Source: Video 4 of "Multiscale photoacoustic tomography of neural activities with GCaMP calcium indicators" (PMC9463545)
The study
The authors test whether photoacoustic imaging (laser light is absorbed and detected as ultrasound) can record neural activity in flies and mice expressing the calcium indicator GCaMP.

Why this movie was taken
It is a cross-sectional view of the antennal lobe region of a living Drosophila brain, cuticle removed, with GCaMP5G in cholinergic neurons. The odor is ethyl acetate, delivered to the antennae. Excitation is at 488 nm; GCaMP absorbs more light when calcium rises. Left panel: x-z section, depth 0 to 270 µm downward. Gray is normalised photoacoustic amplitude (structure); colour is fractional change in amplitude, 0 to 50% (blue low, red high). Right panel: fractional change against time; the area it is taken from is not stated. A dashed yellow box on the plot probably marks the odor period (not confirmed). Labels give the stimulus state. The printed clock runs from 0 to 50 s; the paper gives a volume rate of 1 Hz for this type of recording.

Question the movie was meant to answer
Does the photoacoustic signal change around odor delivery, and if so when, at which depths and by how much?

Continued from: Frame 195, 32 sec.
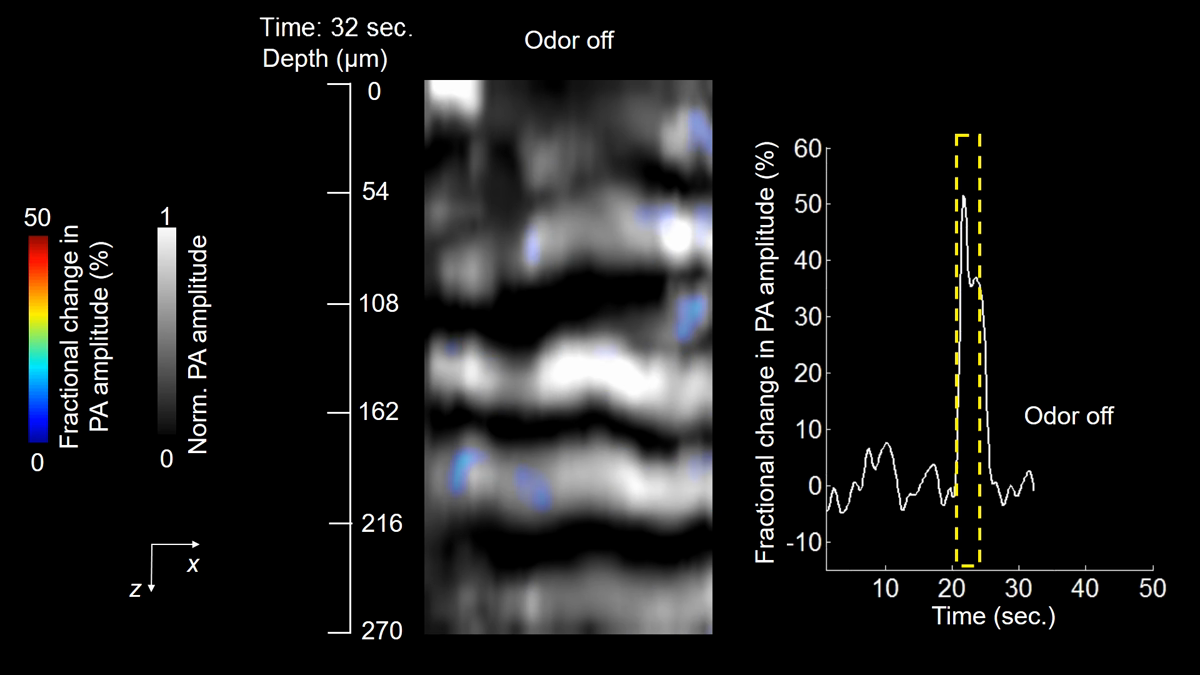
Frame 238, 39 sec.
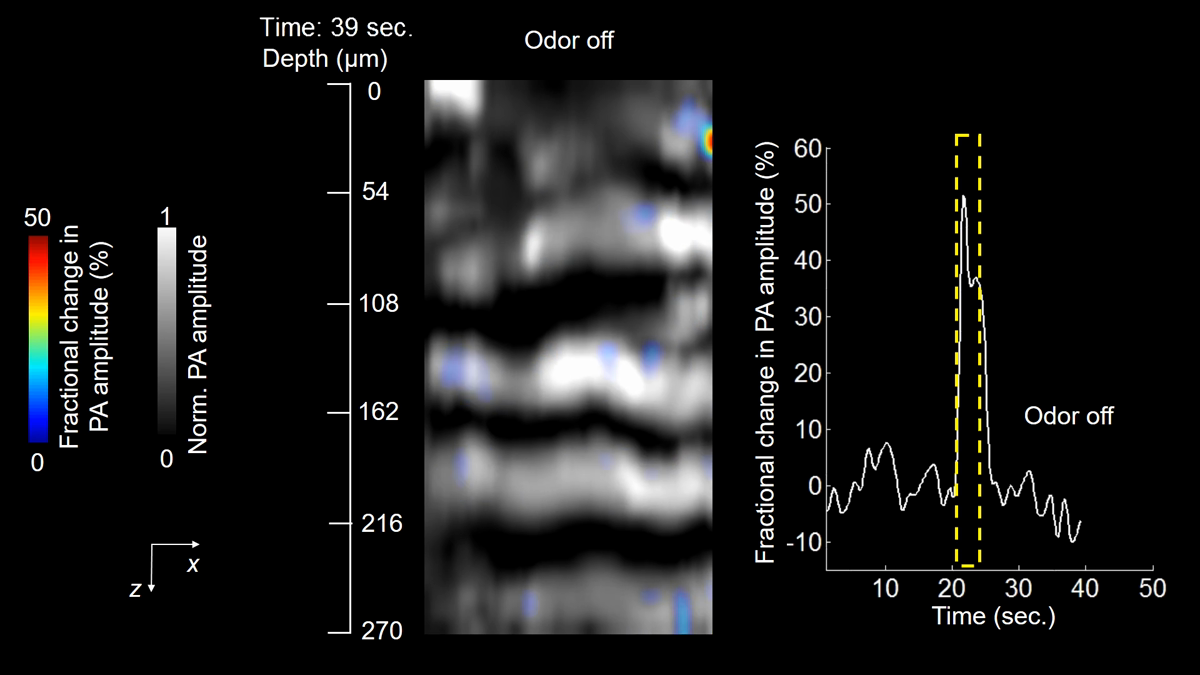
The antennal lobe shows no second odor response, but its signal no longer holds at rest. The trace slips from about 0 to -5% by 34 seconds, then swings between about -2% and -10%, ending near -6%. A delayed fall in calcium through inhibition or reduced spontaneous firing is possible, but the drop begins roughly eight seconds after odor, late for a direct effect. Bleaching, slow brain movement or laser drift could lower the signal too, and swings lasting about two seconds look more like movement or noise than bleaching alone. My 32-second argument against bleaching and displacement therefore covers only the early recovery. The map cannot show where signal was lost.

A patch near 190 µm on one lateral side strengthens to about 25% at 36 seconds, just as the trace dips, then fades by 38. Sparse spontaneous firing could cause this, outside the tissue dominating the trace. Only scattered, weak changes return to the odor-responsive depth, without the earlier coordinated rise.

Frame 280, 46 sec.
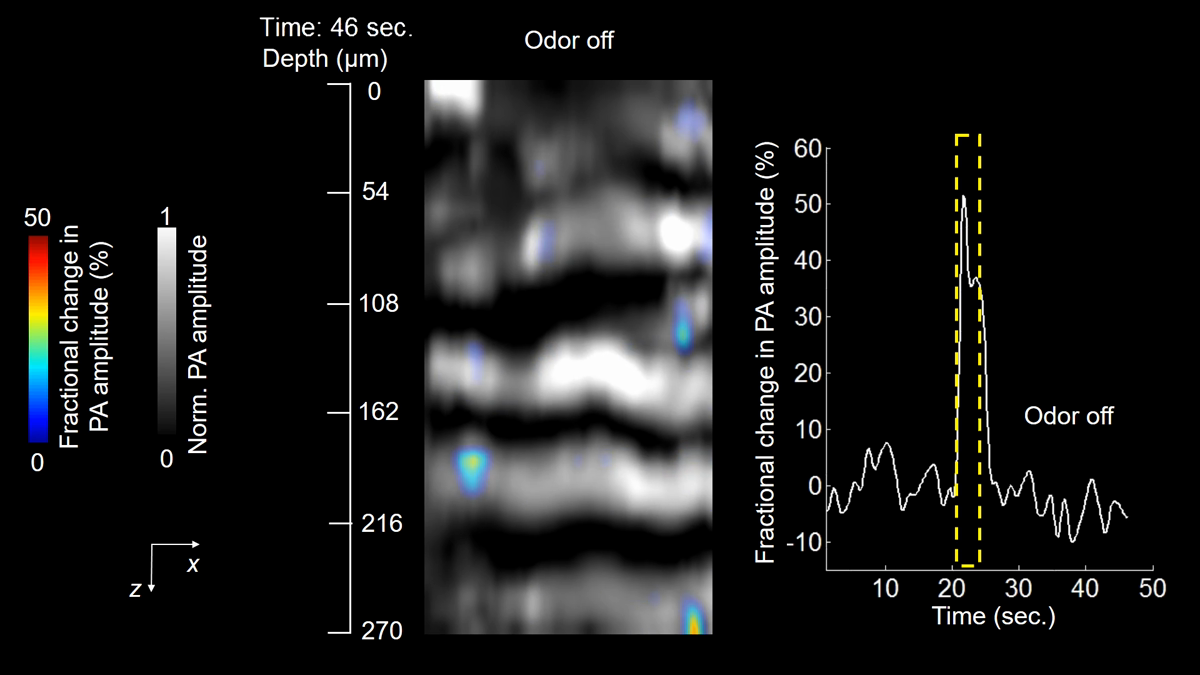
The antennal lobe remains without a coordinated response about 22 seconds after odor. The neurites at 125-160 µm are nearly silent on the map, with only faint change to one side, so the odor-evoked rise has not recurred.

The trace climbs from about -6% to +1% at 41 seconds, falls to about -8% by 43 and ends near -6%. That return to baseline weakens bleaching as the main cause of the decline, since bleached GCaMP would not recover so quickly. Slow brain movement, laser fluctuation or changing spontaneous activity fit better.

A focus near 80 µm builds to roughly 25% at 44 seconds, then fades by 46. It hugs one flank of a strong absorber, where a small sideways shift of tissue would raise the signal, so movement is at least as likely as firing. The patch near 190 µm strengthens again, to about 25-30%. Because signals there also rose before odor, it is probably spontaneous firing or recurrent motion, and not a delayed odor response.

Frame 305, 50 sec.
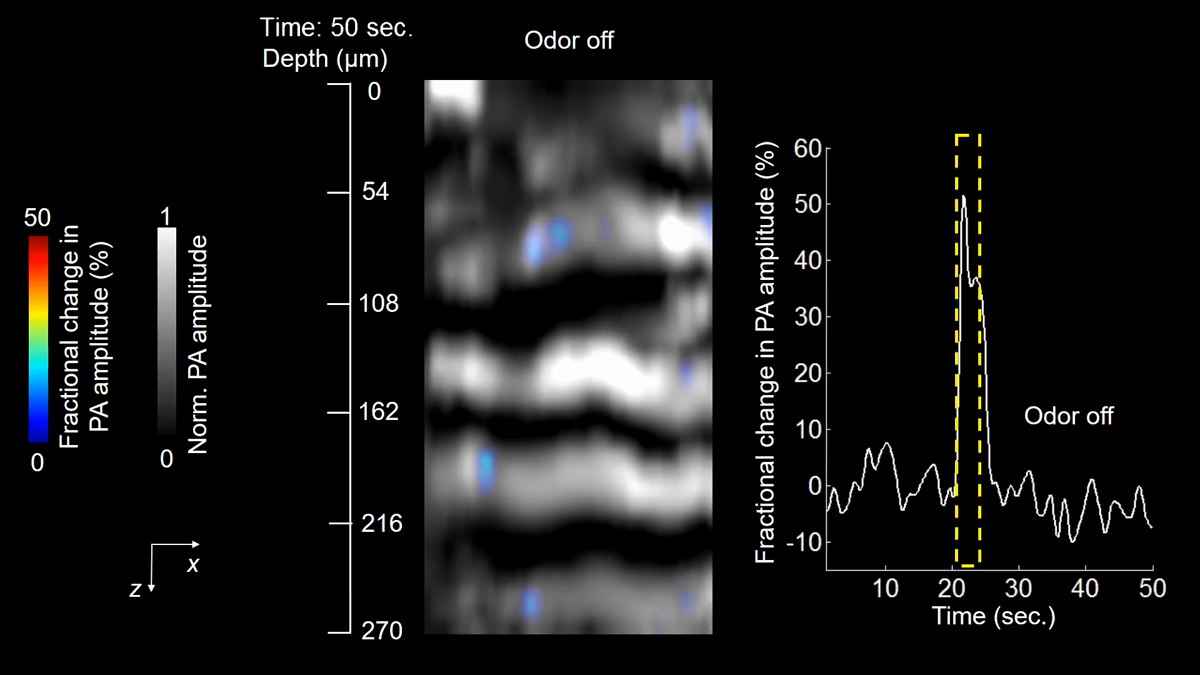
The antennal lobe ends the recording without a second odor response: the neurites at 125-160 µm show only faint change to one side, 26 seconds after the pulse. The trace rises from about -6% to 0 at 48 seconds and falls to about -7%, continuing the late fluctuation.

The patch near 190 µm fades by 48 seconds, leaving a faint trace on one flank of a small absorber, then reappears on the opposite flank at 49. Calcium in a fixed neurite should not switch sides, so slight sideways tissue movement now seems likelier there than the spontaneous firing I favoured at 46 seconds. The 80 µm focus returns, reaches about 25-30% at 48 seconds and weakens into two spots, again along an absorber's flank.

Only the odor-period rise, peaking at +51%, was both broad and far above these fluctuations. That strongly supports an odor-evoked calcium response, but this single trial lacks an odorless puff to exclude movement.

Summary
Olfactory receptor neurons carry odor information from the antennae into the antennal lobe and excite projection neurons by releasing acetylcholine. Both are largely cholinergic, so either could carry GCaMP5G here, and calcium entry during firing should raise photoacoustic amplitude. From 0 to about 19 seconds the lobe showed only scattered patches, and the trace wandered between about -5% and +7.5%. A broad rise then appeared in strongly absorbing tissue at 125-160 µm, partial in the 20-second section and reaching 30-50% in most of it at 21 seconds, with odor on. The partial rise before the label is probably display blending of neighbouring volumes, because the volume view of the same recording starts at 21 seconds. The trace peaked near +51% at about 22 seconds, fell to a plateau near +36%, and returned to about 0 by 26 seconds, two seconds after the odor box closed. Probably receptor axons and projection neurons fired hardest at onset, then partly adapted, and calcium was cleared once receptor drive ended. No second broad response followed by 50 seconds; the trace fluctuated between about +3% and -10%, probably from movement, drift or changing spontaneous activity.

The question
Yes, the signal changes around odor delivery. The rise begins between 20 and 21 seconds, within one sample of odor onset, peaks near +51% at about 22 seconds and ends by about 26 seconds. It lies mainly at 125-160 µm, where several foci reach the 50% display ceiling, with weaker change near 80 and 200 µm that could be partly ultrasound echo. The frames at 20 and 21 seconds show onset; 32 seconds shows recovery. Timing and size are answered clearly, within 1 Hz sampling, blending of about two volumes in the section, and a trace drawn about one second behind it. Depth is answered fairly well: the volume view carries the identical trace, shows its main response at the same depth, and follows the trace there even in quiet periods, although the exact area is unstated. Cause is answered partly. In separate odor recordings from this study, GCaMP fluorescence and photoacoustic signal rise together, which supports a GCaMP response, but this single trial has no odorless puff to exclude movement.

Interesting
First, the response peaks and then holds a plateau during odor. Synaptic depression and GABAergic inhibition could reduce projection-neuron firing while receptor-axon calcium stays sustained, as seen elsewhere (PMC6581506). I am only moderately sure of the shape, which rests on a few samples: in two wide-field recordings from this study, photoacoustic signal climbed through most of the odor without a plateau, although in one of them fluorescence peaked and fell before odor ended. Repeated and longer pulses at a faster rate, GABA-receptor blockers and GCaMP restricted to receptor or projection neurons would test it.

Second, the active depth responds unevenly, with foci at the ceiling beside weaker tissue. These may be glomeruli with receptors sensitive to ethyl acetate, but I am unsure, since baseline absorption and resolution also shape the map. Other odors, registration to a glomerular atlas and simultaneous two-photon imaging would help.

Third, the trace dips to about -10% near 38 seconds and mostly stays below zero afterwards. Delayed inhibition or lower spontaneous firing could do this, but I favor movement or drift, because the dip comes late and partly reverses. Longer repeated trials, odorless puffs and flies expressing calcium-insensitive GFP would distinguish these.

